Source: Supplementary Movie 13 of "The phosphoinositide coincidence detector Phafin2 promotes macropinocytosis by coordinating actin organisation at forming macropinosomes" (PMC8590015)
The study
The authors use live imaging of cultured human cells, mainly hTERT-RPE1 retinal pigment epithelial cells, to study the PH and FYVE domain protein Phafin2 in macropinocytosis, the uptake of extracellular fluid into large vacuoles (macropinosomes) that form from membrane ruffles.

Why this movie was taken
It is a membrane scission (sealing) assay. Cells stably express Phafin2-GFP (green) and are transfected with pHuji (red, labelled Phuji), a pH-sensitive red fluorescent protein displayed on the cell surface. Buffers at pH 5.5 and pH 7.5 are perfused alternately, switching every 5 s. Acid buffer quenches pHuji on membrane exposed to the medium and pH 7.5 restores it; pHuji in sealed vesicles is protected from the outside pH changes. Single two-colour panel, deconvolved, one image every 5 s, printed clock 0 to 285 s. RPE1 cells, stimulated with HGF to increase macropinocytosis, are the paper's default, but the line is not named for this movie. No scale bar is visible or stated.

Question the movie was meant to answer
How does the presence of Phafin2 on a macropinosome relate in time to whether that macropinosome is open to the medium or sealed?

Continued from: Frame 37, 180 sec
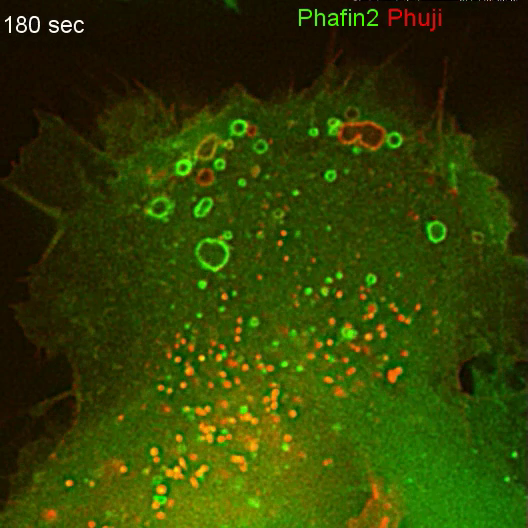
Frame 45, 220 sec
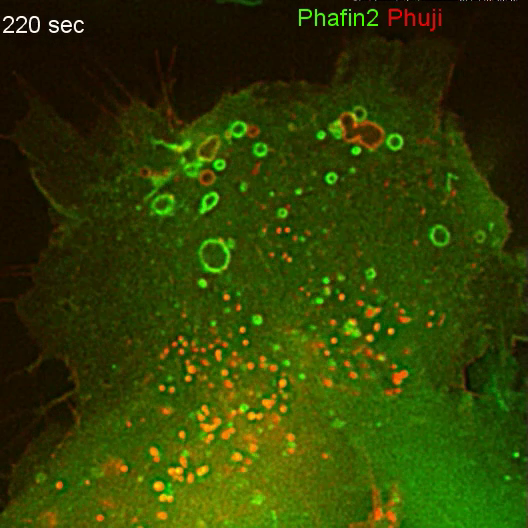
One small vacuole is putting on Phafin2 a second time. The ring against the large front vacuole, coated at 95 to 110 s and nearly bare from 140 to 190 s, regains a rim by 200 s that has more than doubled by 220 s, while its pHuji keeps resisting acid. A brief coat, a gap and a returning coat on one sealed vacuole match the two phases known from other work (PMC10178739), although no PI3P or PI4P probe is present to confirm the cause.

Phafin2 may also collect where surface membrane is folding in. From about 185 s a streak and a wedge grow at the base of the left-front ruffle. The wedge loses most of its pHuji in acid while its Phafin2 stays, so much of it is probably still open; cytosolic protein filling a thick fold could look alike. The streak keeps its pHuji in acid at 200 and 210 s, so it is more probably sealed tubules or vesicles. The round Phafin2 ring beside the wedge flattens by 215 s, perhaps compressed or fusing.

The large front vacuole stays pHuji-bright with only a trace of Phafin2, but a deep constriction now sets off a rounder lobe. Farther inland, a coated oval draws into a teardrop, probably tubulating, while a broad new sheet protrudes at the right front.

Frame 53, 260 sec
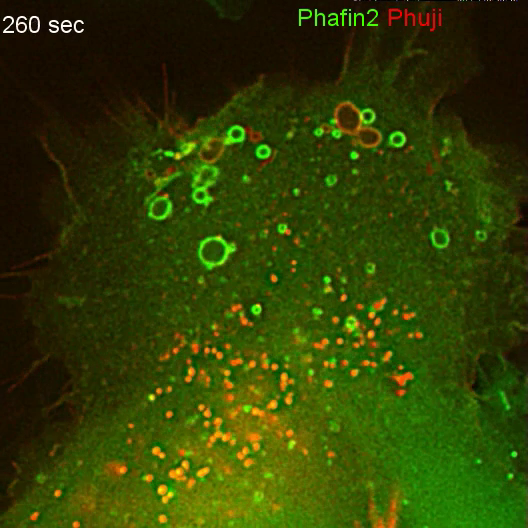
Sealed vacuoles are now exchanging membrane, giving at least one of them another route to a Phafin2 coat. Behind the dual-labelled group, the round pHuji-rich vacuole and the flattened Phafin2 ring press together until 235 s, then give way at 240 s to one larger, weakly coated ring. By 260 s its outline is irregular and Phafin2-rich, and the small coated ring beside it no longer stands apart. The vacuoles probably fused, mixing coated and uncoated membrane, though fresh recruitment or overlap could contribute.

The large front vacuole stays acid-resistant, but its lobes trade sizes: the one nearer the leading edge swells, the other shrinks, and two touching rounded vacuoles remain. Fluid probably passed through the neck, which may since have been cut. Both now carry a thin Phafin2 rim, far weaker than on neighbouring rings, and it grows as their pHuji declines, so it is not bleed-through. The small ring against them roughly doubles its second coat.

On the largest coated vacuole, the small vesicle that has long sat on its flank is now joined to the rim as a knob, and a second short knob appears below. The teardrop rounds up again, so tubulation there is less likely. At the left front, the Phafin2 wedge thins and its streak breaks into puncta as the sheet recedes.

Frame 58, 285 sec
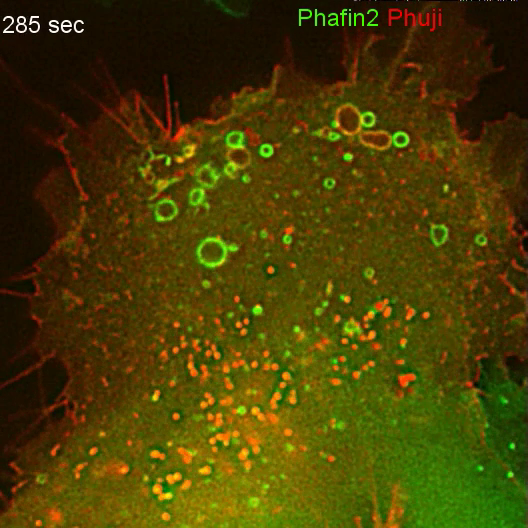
The movie ends with closed vacuoles still remodelling their membrane. Beside the left-front ruffle, a small Phafin2-coated ring emerges from 265 s against the pHuji-rich oval, and the pair moves inward together. The oval may have divided into unequal parts, or a coated vesicle may have come into focus; both rings persist in acid at 270 s, so neither looks open.

On the largest coated vacuole, the flank knob is held off as a bead on a thin neck by 280 to 285 s while the lower knob disappears from the rim. The bead stands where a separate vesicle earlier docked, so it may be that vesicle still attached rather than a new bud, and no cut is seen.

The smaller of the paired front vacuoles elongates until it abuts the strongly coated neighbour, without visible fusion. Both of the pair stay pHuji-bright in acid at 280 s, some 265 s after the first acid test, and their Phafin2 is only a faint rim beside fully coated vacuoles of similar age in view. Here sealing clearly can precede Phafin2 by minutes, and it does not alone fix when a strong coat arrives.

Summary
This cell takes up fluid through surface ruffles that fold in, seal and become macropinosomes, which then exchange membrane and change their lipids. The buffer switches show which membrane is still outside. By 15 s acid quenched pHuji on the margin and ruffles; neutral medium restored it by 35 s, and the cycle repeated to the end. Several front vacuoles kept their pHuji through every acid pulse, so they were sealed.

Phafin2 did not track the buffer. It came and went on closed vacuoles. A right-flank vacuole, acid-resistant but bare at 15 to 25 s, gained a coat by 30 s and lost most of it by 90 s. The round vacuole behind the dual-labelled group was coated from about 60 to 130 s. A small ring by the large front vacuole was coated at 95 to 110 s, nearly bare at 140 to 190 s, then coated again from 200 s. The large front vacuole stayed sealed and gained only a faint rim late. Vacuoles also probably fused, at about 30, 100 and 240 s, and one probably shed a tubule at 160 to 180 s. The lipids presumed to recruit Phafin2 were not imaged.

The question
Largely answered: strong Phafin2 coats came after sealing. Clear Phafin2 rings with enough pHuji to test were on acid-resistant vacuoles. On the right flank, acid resistance preceded the coat by at least 10 s; its pHuji dipped at 30 s, so a brief reopening then is not excluded, but it was sealed again by 40 s. The round vacuole resisted acid from at least 30 s and its coat built from 60 to 110 s. Both later lost Phafin2 without reopening, so a bare sealed vacuole may be one between phases. This fits the brief first phase and later endosomal phase described elsewhere (PMC10178739, PMC8325962); the small ring near the front shows both, and the front vacuole's smaller neighbour, coating slowly from about 80 s onward, probably shows the second.

No vacuole is clearly caught switching from open to sealed, so the exact delay from scission is unmeasured. Inland coated vacuoles have too little pHuji to test. The wedge at 200 and 220 s leaves Phafin2 on open folds possible.

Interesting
The brief coats differ in length, about 60 s on the right flank, 75 s on the round vacuole and 30 s on the small ring. Vacuole size, or how fast PI3P and PI4P are turned over, may set the time. The spread is measured; the cause is a guess. Follow single vacuoles from birth with PI3P, PI4P and actin probes, and inhibit VPS34 acutely, which should remove only the later coat.

The largest coated vacuole shrinks by just over a quarter in diameter from 0 to 285 s, about 60% of its volume if spherical. Tubulation could remove membrane while ion export removes water. I am fairly sure of the smaller profile, less of the volume, because focus could shift. Test with z-stacks, a fluid-phase dye, and PIKfyve or ion-channel inhibitors.

Many deep puncta stay pHuji-bright in acid and neutral medium, although late endosomes usually acidify enough to quench it. They may be near-neutral recycling endosomes, or the signal may be residual or autofluorescence. I am unsure. Test with untransfected cells, Rab11 and LAMP1 markers, and bafilomycin.

